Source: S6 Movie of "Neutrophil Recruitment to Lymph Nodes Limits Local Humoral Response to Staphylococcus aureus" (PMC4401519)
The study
The authors inject Staphylococcus aureus, inactivated or live, under the skin next to the inguinal lymph node of mice, film immune cells in the node by intravital two-photon microscopy, and ask how neutrophils behave there and whether they affect the local antibody response.

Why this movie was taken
It is part of the description of neutrophils and lymphocytes in the immunized node. A LysM-GFP mouse was imaged 12 h after injection of S. aureus bioparticles (heat-killed bacteria), at the border between the T cell zone and the B cell follicle. Bright green: neutrophils (GFP high); dimmer green: dendritic cells (GFP medium/low). Red: DsRed CD4+ T cells transferred 24 h before imaging. Gray: blood vessels (Evans Blue). Blue: collagen (second harmonic signal). Arrows and circles were added by the authors to point out selected cells. Single panel; z-stacks 60 µm deep, stated as one every 12 s; printed clock runs from 0 to about 37 min. Scale bar 30 µm.

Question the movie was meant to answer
Do the green cells and the CD4+ T cells come into contact in this region, and if so, how long do contacts last for each type of green cell?

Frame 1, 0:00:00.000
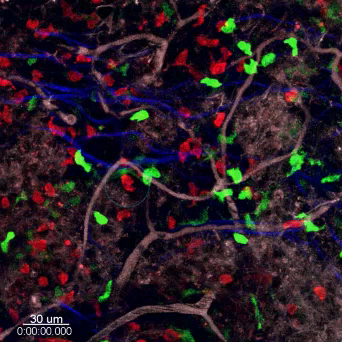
This is the border between T cell zone and B cell follicle in a draining lymph node, where CD4+ T cells normally crawl over a stromal network, sampling dendritic cells for antigen and, if activated, moving toward B cells to give help. Twelve hours after heat-killed *S. aureus* arrived, neutrophils share this space. In other work, neutrophils enter inflamed nodes through high endothelial venules or lymphatics; a single frame cannot show which route these took. The experiment asks whether neutrophils and dendritic cells touch T cells and for how long, since a brief brush and a sustained conjugate imply different communication.

Neutrophils, with high LysM-GFP, are already scattered through the tissue, many beside capillaries. Several are elongated or lobed, as expected of crawling cells. Dimmer, more irregular GFP cells fit dendritic cells, though depth also dims signal. DsRed T cells are plentiful but uneven, sparser in one corner that is probably follicle. Evans Blue outlines continuous vessels, but hazy signal between them suggests some dye has leaked or been taken up by cells.

Some T cells already abut or overlap GFP cells, and the authors circle one near a vessel bend. Because the image compresses 60 µm of depth, these are candidate contacts; only shared movement or persistence can support them.

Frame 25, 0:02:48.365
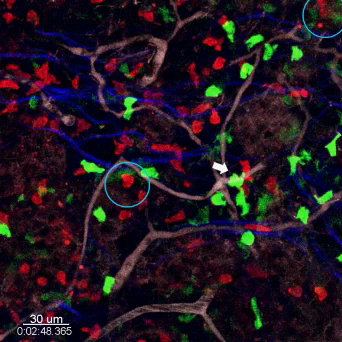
Two kinds of encounter are now separating. At the vessel bend, the circled T cell keeps changing shape but stays beside a dim GFP cell, probably a dendritic cell, for the full 2 min 48 s. Persistence amid moving neighbours strengthens the case for a real contact, although activation cannot be read from it. A second circle marks T cells near dim GFP cells in the upper corner.

At the arrow, a T cell crosses from beside the capillary branch point, covering roughly 15 µm, and meets a neutrophil that has stayed nearby. They abut only in the last half minute or so, so duration is still open; chance crossing of two crawling cells could explain it.

Elsewhere, a central T cell group disperses, while most neutrophils reshape and make short moves, probably actin-driven crawling. The dim cell along the nearby capillary mostly stays put, as expected of a network-anchored dendritic cell. A vessel segment newly in view suggests slight depth drift, so cells that appear or vanish may not have migrated.

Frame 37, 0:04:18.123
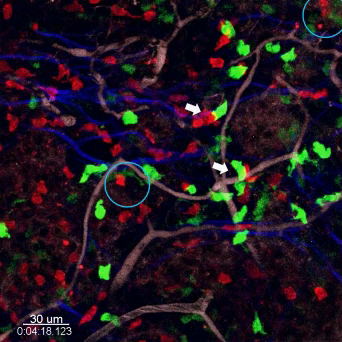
A second neutrophil now finds T cells by active crawling. It starts about 15 µm from a loose T cell group, stretches into a crescent, and advances tip first while the T cells draw together. Its tip reaches them only in the last half minute, and the overlap is clearest now. Directed attraction is possible, but a chance meeting in crowded tissue would look the same.

At the first arrow, the T cell stays at the neutrophil's flank for about another 90 s, while both reshape and their shared edge shifts, apart from a possible slight separation midway. This is longer than a simple crossing, yet looks like a mobile, loose contact.

The circled T cell at the vessel bend, by contrast, shifts only a few micrometres and remains by the dim, probable dendritic cell past 4 min. Other dim cells also hold position, supporting their sessile identity. Capillary segments appear and vanish, so continued depth drift could hide or mimic some contacts.

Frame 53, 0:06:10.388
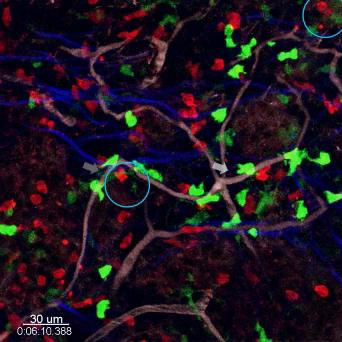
Both arrowed neutrophil–T cell encounters now end, which suggests these cells touch while crawling without forming a stable conjugate. The crescent-shaped neutrophil keeps a shrinking edge on the T cell group until about 5:37, then rounds up with a clear gap between them, so that contact lasted a little over 1.5 min. At the branch point, the neutrophil shifts onto the capillary while the T cell slides to the other side. They touch on and off until about 5:59, then lie a few micrometres apart, giving roughly 3 min of loose contact. Both partners stay in view, so depth drift alone is unlikely to explain these partings. Weak adhesion that yields to ongoing motility is a plausible cause.

The circled T cell instead remains beside the dim, probable dendritic cell past 6 min, so the difference in duration is widening. In the lower vessel, a stretched T cell fits the outline and displaces the dye as it crawls about 28 µm, so it is probably inside the lumen; that speed, near 15 µm/min, is far slower than free blood flow. Near the bend, one neutrophil climbs about 15 µm along the capillary; whether it is heading for T cells or following the vessel is unclear.

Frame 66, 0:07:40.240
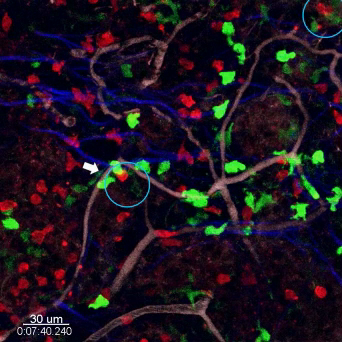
The circled T cell, still held in place past 7.5 min, is now visited by neutrophils. One above the vessel bend shifts only a few micrometres onto it, and their signals overlap clearly only in the last half minute or so. A second neutrophil slides up along the capillary to its edge. So a T cell that hardly moves can be touched by neutrophils passing along the vessel, though depth projection could exaggerate the overlap. The dim, probable dendritic cell arches under the bend and overlaps the upper half of the T cell, so their contact probably continues. A fainter GFP body to one side, which may be another branch or a second cell, lies clear of it.

The branch-point pair keeps separating, to about 30 µm: the T cell stretches along the capillary toward a GFP cluster while the neutrophil drifts the other way, confirming that their bond did not last. From that cluster, a neutrophil slides roughly 20 µm into a side branch in about a minute, taking on a smooth rod shape that fits the vessel outline, as expected of a cell squeezed inside the lumen. It leaves a dimmer, branched cell behind, probably a dendritic cell it had overlain.

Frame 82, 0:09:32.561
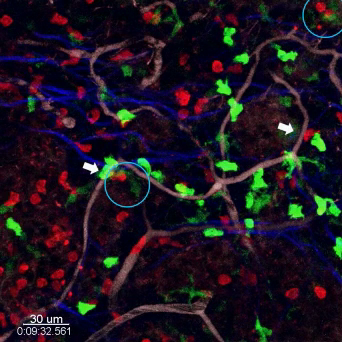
A third neutrophil–T cell encounter forms by the same route as the first two, with both partners crawling until they meet. Beside the looping capillary, at the new arrow, a T cell moves about 10 µm inward while a neutrophil leaves the side of the branched GFP cell and advances about 7 µm toward it. They abut only by 9:32, so its duration is open. Mutual attraction is possible, but independent paths crossing would look the same.

At the vessel bend, the neutrophils gather against the circled T cell, with overlap persisting for nearly 2 min. The T cell flattens and reshapes but does not leave, and the dim, probable dendritic cell still arches over it. It may be held there, so long neutrophil overlap need not mean neutrophils are anchoring it.

The branched cell at the junction now shows clear processes as its neutrophil neighbour departs, supporting a dendritic identity. T cells beneath it barely move for about 2 min, another candidate for longer contact. The T cell in the lower vessel reaches the fork, takes its triangular shape for a moment and turns into the wider stem, strong support for its being inside the lumen.

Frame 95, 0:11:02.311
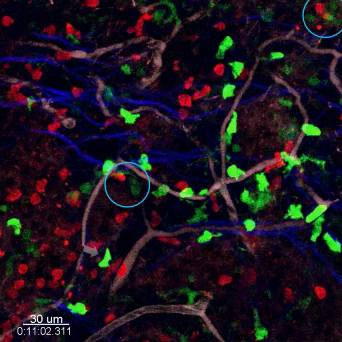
The third neutrophil-T cell contact breaks almost as soon as it forms, and the T cell then moves to a probable dendritic cell. The pair still abuts at 9:43 but shows a gap by 9:54, so contact lasted well under a minute. Over the next minute the T cell crosses the capillary and travels about 15 µm to the branched cell's edge, while the neutrophil climbs onto the vessel. A second T cell collects there too, and the branched cell shows a process about 20 µm long. Dendritic probing or chemokine guidance could explain this, but so could random crawling or depth drift exposing the process.

At the vessel bend, the neutrophil rounds up and much of its overlap shrinks, yet the circled T cell stays beside the dim cell past 11 min. Neutrophil overlap is therefore unlikely to be what holds it.

The T cell inside the wider vessel stem crawls on by about 20 µm, passing a neutrophil outside the wall. That neutrophil narrows and its edge briefly overlaps a different, fainter T cell beside the vessel. The rod-shaped neutrophil passes from its side branch into the same lower vessel, so both cell types can crawl within one lumen.

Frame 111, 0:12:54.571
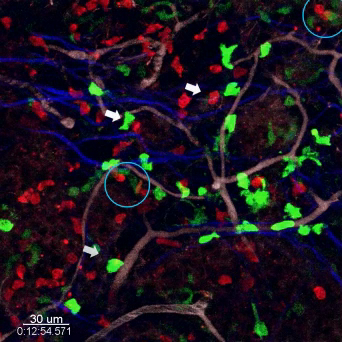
A T cell now leaves the branched, probable dendritic cell for a neutrophil cluster, so sustained contact does not follow every dendritic encounter. It rounds up, moves about 15 µm along and off the capillary, meets a neutrophil protrusion near 11:47 and is clasped by it from about 12:20 onward. Neutrophil clasping would fit, but so would cells stacked in depth. The earlier suggestion that T cells beneath this branched cell were long-term partners is weakened.

The newly arrowed neutrophils again make loose contacts. One T cell approaches, nearly touches for about 30 s, then stands clear; another abuts its neutrophil only from about 12:30. The neutrophil by the larger vessel stretches to the wall and rounds up there, with uncertain T cell overlap.

The circled T cell remains beside its dim partner near 13 min, and a second T cell overlaps the fainter GFP body in the same circle from about 12:20. The T cell in the vessel stem leaves the imaged depth by about 12:40, after crawling roughly 128 µm since the start, near 10 µm/min. Meanwhile, the rod-shaped neutrophil slides about 23 µm the same way along that vessel, filling its outline, so it is probably inside.

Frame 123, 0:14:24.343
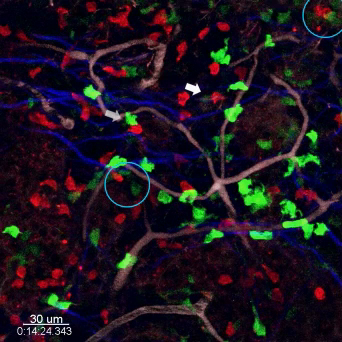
The arrowed neutrophil by the upper capillary now holds a T cell longer than many earlier pairs: the two abut from about 12:30 to 14:24, reshaping but shifting only a few micrometres. The other arrowed pair never consolidates, as its neutrophil flattens onto the capillary and leaves the T cell behind.

At the neutrophil cluster, the T cell dwindles to a speck by about 14:01 and is gone by 14:24. It probably slid beneath the neutrophils or left the imaged depth; uptake is not shown, so a little over 2 min is only its visible contact time. On the nearby capillary, another T cell stays put while a neutrophil curls around its lower edge.

The circled T cell remains beside its dim, probable dendritic partner past 14 min. The second T cell instead peels off the fainter GFP body by about 13:40 and appears to crawl away below it, after roughly 1.5 min. Contacts with dim cells therefore vary too, perhaps with antigen recognition.

The rod-shaped neutrophil turns back, retreating about 8 µm along its vessel. Reversal means it is crawling rather than drifting with blood.

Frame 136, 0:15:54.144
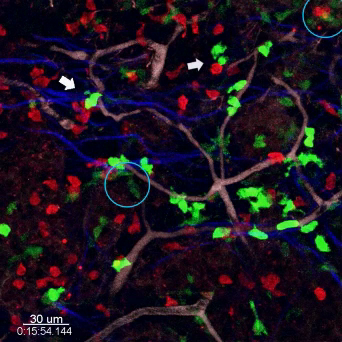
The longest contact followed so far, the circled T cell with its dim, probable dendritic partner, can no longer be timed. From about 14:36 the T cell shortens and slips roughly 5 µm along the dim cell toward the vessel bend, where other T cells are arriving. By 15:54 it cannot be told apart from that group, so it may have joined them or left the imaged depth. The neutrophil–T cell pair by the upper capillary ends when the neutrophil shrinks over its T cell and disappears by about 14:58. The T cell stays behind, rounded, before fading, so the neutrophil probably moved out of depth and their roughly 2 min is a minimum.

Other neutrophils behave as before. One slides off along the capillary from the T cell it had curled around. A newly arrowed neutrophil shifts about 5 µm to the edge of a T cell group. The other thins into lobes, stands about 2 µm off its T cell from 14:36 to 15:20, then touches it again from about 15:43.

T cells also reach probable dendritic cells: one overlaps a dim cell inside the vessel loop by about 15:20, and another emerges beside a capillary and creeps about 10 µm to the branched cell's edge.

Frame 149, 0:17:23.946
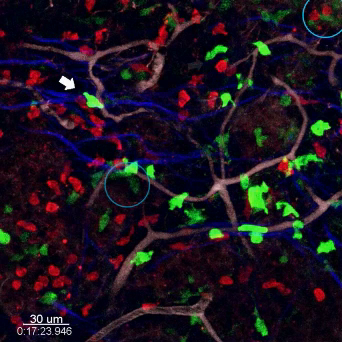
A T cell now engages the branched, probable dendritic cell at the capillary junction. It moves along the capillary, overlaps a process by about 16:05, then bends off the vessel and stays against it until 17:24, its shape and shared edge changing while the branched cell holds its place. This could be antigen probing, but after only about 80 s its outcome is open.

Neutrophils keep letting go. The two-lobed one overlaps its T cell until about 17:01 and is clear of it by 17:24, ending a renewed contact of about 1.5 min. On the larger vessel, another leaves its T cell overlap and moves about 14 µm. The remaining arrowed neutrophil pivots in place beside a T cell as the neighbouring group loosens.

The rod-shaped neutrophil turns forward again and speeds up, covering about 23 µm and crossing another neutrophil without deflecting. That supports crawling inside the vessel, far slower than free blood flow, although separate depths would also allow it.

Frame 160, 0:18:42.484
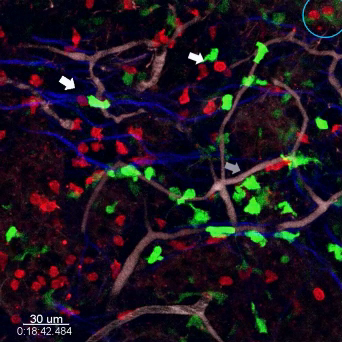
The T cell at the branched, probable dendritic cell now stretches along the capillary, but its trailing or anchored end keeps overlapping that cell's edge. Contact has lasted over 2.5 min, so it has outlived the first 80 s, though tension from crawling away or continued probing would look alike.

Below it, a large neutrophil mass opens into separate cells within about 45 s, exposing a dim GFP cell with T cell signal beside it. Neutrophil clusters can therefore hide probable dendritic contacts, making earlier overlaps here harder to assign. A T cell squeezed between these neutrophils dwindles, perhaps slipping deeper.

The arrowed neutrophil by the upper capillary draws about 4 µm away, leaving its T cell rounded and barely touching. Another abuts a T cell from about 17:35 to 18:08, then parts, again a brief contact. Two T cells in the corner circle hardly move beside dim cells.

The rod-shaped neutrophil pauses, then covers about 20 µm along its vessel, consistent with intermittent intravascular crawling.

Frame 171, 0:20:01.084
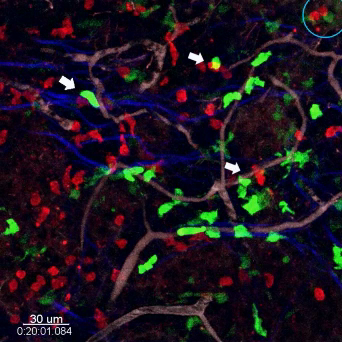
The T cell at the branched, probable dendritic cell lets go and goes straight to a neutrophil. Its trailing end pulls free by about 19:04, so that contact lasted roughly 3 min, and the stretched shape seen earlier now looks like departure rather than continued probing. The branched cell stays put with its processes out. The T cell's front meets a neutrophil under the capillary at the same time, but by 19:49 it has rounded up and a gap is opening, so they touch for about half a minute. Chance collision along a shared vessel would explain this.

The upper arrowed neutrophil reverses its retreat: it overlaps its T cell from about 18:53 and settles compactly over it by 20:01. Clasping or stacking in depth could both produce this, and uptake is not shown. The left arrowed neutrophil pivots and lengthens yet remains beside its T cell, another contact that outlasts a brief brush.

The rod-shaped neutrophil travels about 19 µm farther along its vessel, slowly at first, then faster.

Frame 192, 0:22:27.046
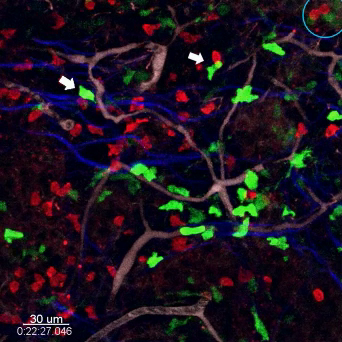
A T cell returns to the same neutrophil after leaving it, so encounters here can be brief and repeated. From the capillary junction it slides about 10 µm along the vessel until about 21:08, turns back, overlaps the neutrophil at 21:42–22:04, then emerges among the cluster beneath by 22:27. Confined crawling among crowded neutrophils would explain this; attraction is possible.

The upper arrowed neutrophil overlaps its T cell from 18:53 until about 21:08, then stretches away with one end still touching. The T cell re-emerges apparently whole, which argues against uptake and gives at least 3.5 min of contact. The left arrowed neutrophil also stays beside its T cell, so some neutrophil contacts last minutes.

In the corner circle, the T cells still barely move beside dim, probable dendritic cells. The rod-shaped neutrophil shifts about 9 µm toward the larger vessel branch, then creeps back; reversal favours active crawling over being carried by flow.

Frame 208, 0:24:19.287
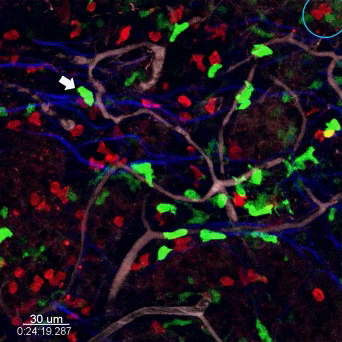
The T cell that entered the neutrophil cluster stays there for nearly 2 min but does not pair with one cell. It lies between several neutrophils, overlaps one most clearly at 23:45–23:57, then shifts toward the capillary branch with a neutrophil still touching it. Crowding could produce this series of contacts without selective adhesion. The dim GFP cell behind it now shows fine processes, so some of this contact may have been with a probable dendritic cell.

The upper arrowed neutrophil gives up its overlap after about 23:23 and rounds up just below its T cell, almost touching. Its engagement thus lasted about 4.5 min, among the longest followed for a neutrophil here. The left one pivots but stays beside its T cell. Near the far capillary, another neutrophil and T cell close a gap and overlap from about 23:45.

In the corner circle, T cells still stay beside dim cells. The rod-shaped neutrophil reverses about 11 µm, mostly late, while another aligns and follows along the same vessel, consistent with active crawling.

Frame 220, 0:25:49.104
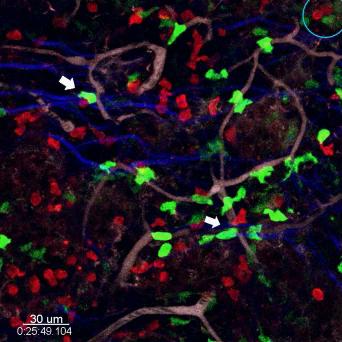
The T cell in the neutrophil cluster works its way out, which favours confinement among crowded cells over stable pairing. It squeezes about 11 µm down beside the capillary branch, while the neutrophil above still overlaps its rear until about 25:15; by 25:49 a gap has opened. It now lies just above the newly arrowed neutrophil, which has stretched along the vessel to that spot, so one partner may be replacing another.

By the far capillary, a T cell slips from its neutrophil's overlap after about 1.5 min, leaving them end to end. Another crawls about 12 µm to a neutrophil on the central capillary and stays from about 25:04. The upper neutrophil has split into lobes away from its T cell. The left one has stayed within about a micrometre of the same T cell since about 17:30, over 8 min, so neutrophil contacts are not always brief.

In the corner circle, T cells remain by dim cells. The rod-shaped neutrophil and its supposed follower move oppositely, weakening the idea of following and supporting active crawling.

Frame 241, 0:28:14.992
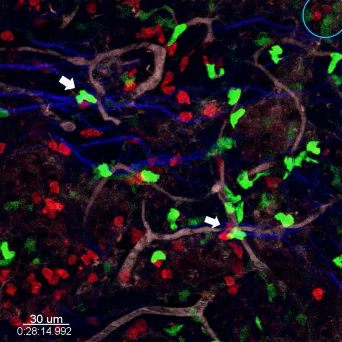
The T cell leaving the cluster does swap partners. It squeezes down beside the capillary branch, touches the arrowed neutrophil from about 26:00, overlaps it by 26:33 and emerges on the far side still attached at 28:14. That is over 2 min of moving contact, though neutrophils merge at this crossing. By the far capillary, a neutrophil stretches back onto the T cell it had left end to end and holds it until that T cell fades near 27:53, about 4 min in all. The left arrowed pair passes 10 min, weakening duration alone as a way to separate neutrophil from dendritic contacts, and beyond the vessel bend another neutrophil overlaps a T cell from about 26:20. A further T cell climbs the central capillary to a dim, probable dendritic cell by 28:14.

Blood flow now returns to the lower vessel. Until 27:08 its dye is smooth around the rod-shaped neutrophil; at 27:19 the neutrophil is gone and changing dark streaks fill the vessel, probably red-cell shadows like those in a neighbouring vessel that is striped throughout. Flow probably swept it away, strong support for an intravascular position. Whether it had plugged the vessel is not shown, since the dye was already smooth before it entered.

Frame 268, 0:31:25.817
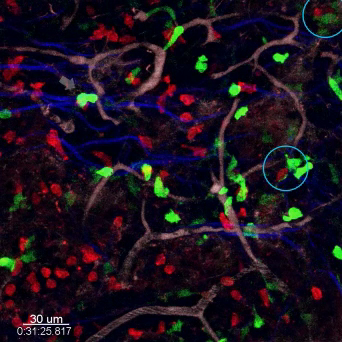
The probable dendritic cells prove less fixed than the earlier notes assumed. One dim GFP cell on the central capillary curves around the vessel and its main body shifts about 15 µm down the side by 31:25, leaving a small tag behind. Two overlapping dim cells, one of them crawling off, would look the same, and drift may add to it, but dim cells can evidently reshape or crawl. Nearby, a newly circled T cell moves about 6 µm toward a branched GFP cluster, then holds from about 29:56 against what looks like a dim process, perhaps antigen sampling.

Some neutrophil contacts keep turning over. At the vessel crossing, the T cell reverses up the capillary and parts by about 29:56. Another overlaps a neutrophil that retracts its long tail and bends around it, and higher up a T cell crosses a neutrophil from about 30:52. Others last. The left arrowed pair nears 14 min, though its T cell is now a trace. Beyond the vessel bend, a compact neutrophil keeps its T cell overlap for about 5 min, even as a second neutrophil slides off it near 29:30; stacking in depth could mimic this. Inside the vessel loop, T cell signal stays beside a dim cell.

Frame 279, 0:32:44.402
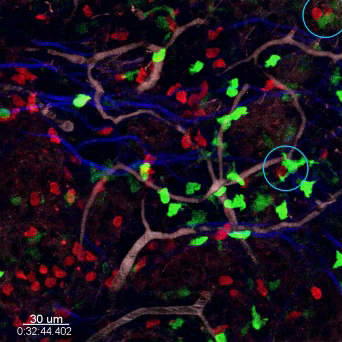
The circled T cell is now embraced by its GFP partner, which looks more like a probable dendritic cell as a neutrophil leaves. The neutrophil pulls off the cluster and moves about 12 µm away by 32:44, exposing a branched body that stays on the vessel, with a thin process along the T cell's underside. The T cell barely moves, so contact has lasted nearly 3 min. This fits antigen sampling, though the branched cell is about as bright as neutrophils and its identity rests on shape.

Several neutrophil contacts end meanwhile. At the tip of the upper capillary, a T cell stretches, parts from its neutrophil by about 32:00 and moves roughly 15 µm to another vessel. Beyond the vessel bend, a neutrophil holds a T cell only by its tip at 31:48–32:11, then withdraws. The left arrowed neutrophil rounds up as its T cell disappears between 31:26 and 31:48, closing about 14 min of contact; shifting vessels suggest depth drift, so that end cannot be timed as a true release. By contrast, the compact neutrophil beyond the bend still overlaps its T cell after more than 6 min.

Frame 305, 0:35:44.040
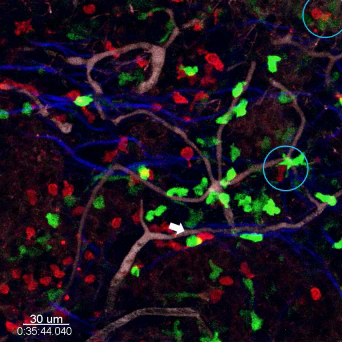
The newly arrowed T cell changes neutrophil partners, another loose, serial contact. At first it overlaps the flat neutrophil below the vessel crossing. By 34:14 it stretches between this neutrophil and the one to its left, then overlaps the left one at 35:10–35:44 and leaves a gap behind. Crawling between crowded neighbours would explain this without selective adhesion.

The circled T cell stays beside its branched, probable dendritic cell for nearly 6 min in all. The thin process beneath it is gone by 35:44, when it has elongated and touches mainly at its upper end, so it may be letting go. Beyond the vessel bend, the compact neutrophil overlaps T cell signal throughout, now about 9 min, a long neutrophil contact unless the cells are merely stacked in depth.

A T cell away from neutrophils crawls about 20 µm in 2.5 min with a thin trailing tail, showing that local motility remains brisk. In the upper loop, a smooth, oval neutrophil sits within the vessel outline among shifting dark shadows, probably blood cells. It slides about 8 µm down the vessel, then vanishes between 35:22 and 35:44 while the vessel stays in view. Release into flow fits better than depth drift, a second probable intravascular neutrophil.

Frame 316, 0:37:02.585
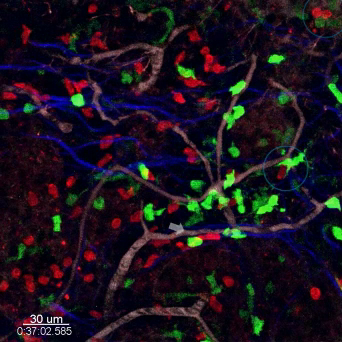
The arrowed T cell does not move on this time. It stays attached to the left neutrophil, overlapping more from about 36:06, so this contact reaches nearly 3 min. Its other end stretches toward the neutrophil it left, which has crawled about 12 µm back, so the T cell nearly bridges the two. The circled T cell still touches its branched, probable dendritic cell after about 7 min, so the release I suspected has not happened. T cell signal also remains beside dim cells in the corner.

Turnover continues around them. One T cell crawls about 14 µm onto a capillary, another slides beneath a flattened neutrophil, and T cell signal appears among reshuffling neutrophils at the junction. The compact neutrophil beyond the vessel bend lengthens but keeps its T cell overlap, now over 10 min.

Overall, both GFP populations appear to meet CD4+ T cells. Neutrophil contacts are mostly brief and serial, but at least two exceed 10 min; probable dendritic contacts more often persist, and durations overlap. Depth projection limits exact timing, and the movie does not show what any contact communicates.

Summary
In this draining node, 12 h after heat-killed *S. aureus*, motile neutrophils and CD4+ T cells share a space with mostly sessile, dimmer LysM-GFP cells that are probably dendritic. T cells and neutrophils met mainly by crawling into each other along capillaries. Early arrowed pairs held for under a minute to about 3 min (to 9:54), then parted with both cells in view. A T cell near the bending capillary instead stayed beside a dim cell from 0:00 past 14 min, then slipped toward a T cell group and could no longer be followed around 15:54.

Later contacts blurred this contrast. One neutrophil held its T cell for about 4.5 min (18:53–23:23), another for about 14 min (17:30–31:26) and a third for over 10 min (26:20–37:02), while a T cell left a branched, probable dendritic cell after about 3 min (by 19:04). T cells also passed serially between crowded neutrophils (21:20–28:14, 34:14–37:02). A later T cell remained beside a branched GFP cell from about 29:56 to the end. Other leukocytes crawled inside vessels, one of which regained flow at 27:19.

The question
The movie answers this partly. Both GFP populations appear to contact CD4+ T cells. Many neutrophil contacts were loose, from under a minute to about 3 min (2:48–5:59, 3:56–5:37, 9:32–9:54), but some lasted 4–4.5 min and two lasted over 10 and about 14 min. Probable dendritic contacts more often lasted: over 14 min at the bend (0:00–14:36), about 7 min at the later circle (29:56–37:02), and apparently over 30 min in the corner, where individual T cells were not tracked throughout. Some ended within 1–3 min, so the ranges overlap. Cell identity rests on brightness and shape, 60 µm of projected depth can mimic touching, and drift cuts some contacts short. Function is not shown.

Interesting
1. A T cell crawled about 128 µm inside the lower vessel (0:00–12:40, near 10 µm/min), and a rod-shaped neutrophil followed the same lumen with pauses and reversals. The dye there was smooth until 27:08; at 27:19 the neutrophil was gone and moving dark streaks filled the vessel. Flow had probably been stalled, letting cells crawl, then resumed and swept the neutrophil off. The position and timing are fairly certain; whether cells caused the stall is not. In mouse brain, adhered neutrophils do cause non-flowing capillaries [PMC7303150]. Line scans of flow before and after blocking integrins would test it.

2. Two rounded T cells in the sparsely populated, probably follicular region shift only about 3 µm between 0:00 and 37:02, with no evident GFP partner. They may be bound to unlabelled B or dendritic cells, or be dying. Their immobility is fairly certain; the cause is not. Labelled B cells, a broad dendritic reporter and a death dye would test this.

3. Neutrophils crowd the capillary junction, and T cells there are passed between partners or return to one. Crowding may generate repeated contacts without adhesion, or neutrophils may attract T cells. I am unsure. Three-dimensional tracks could be compared with randomised tracks and with neutrophil-depleted nodes.

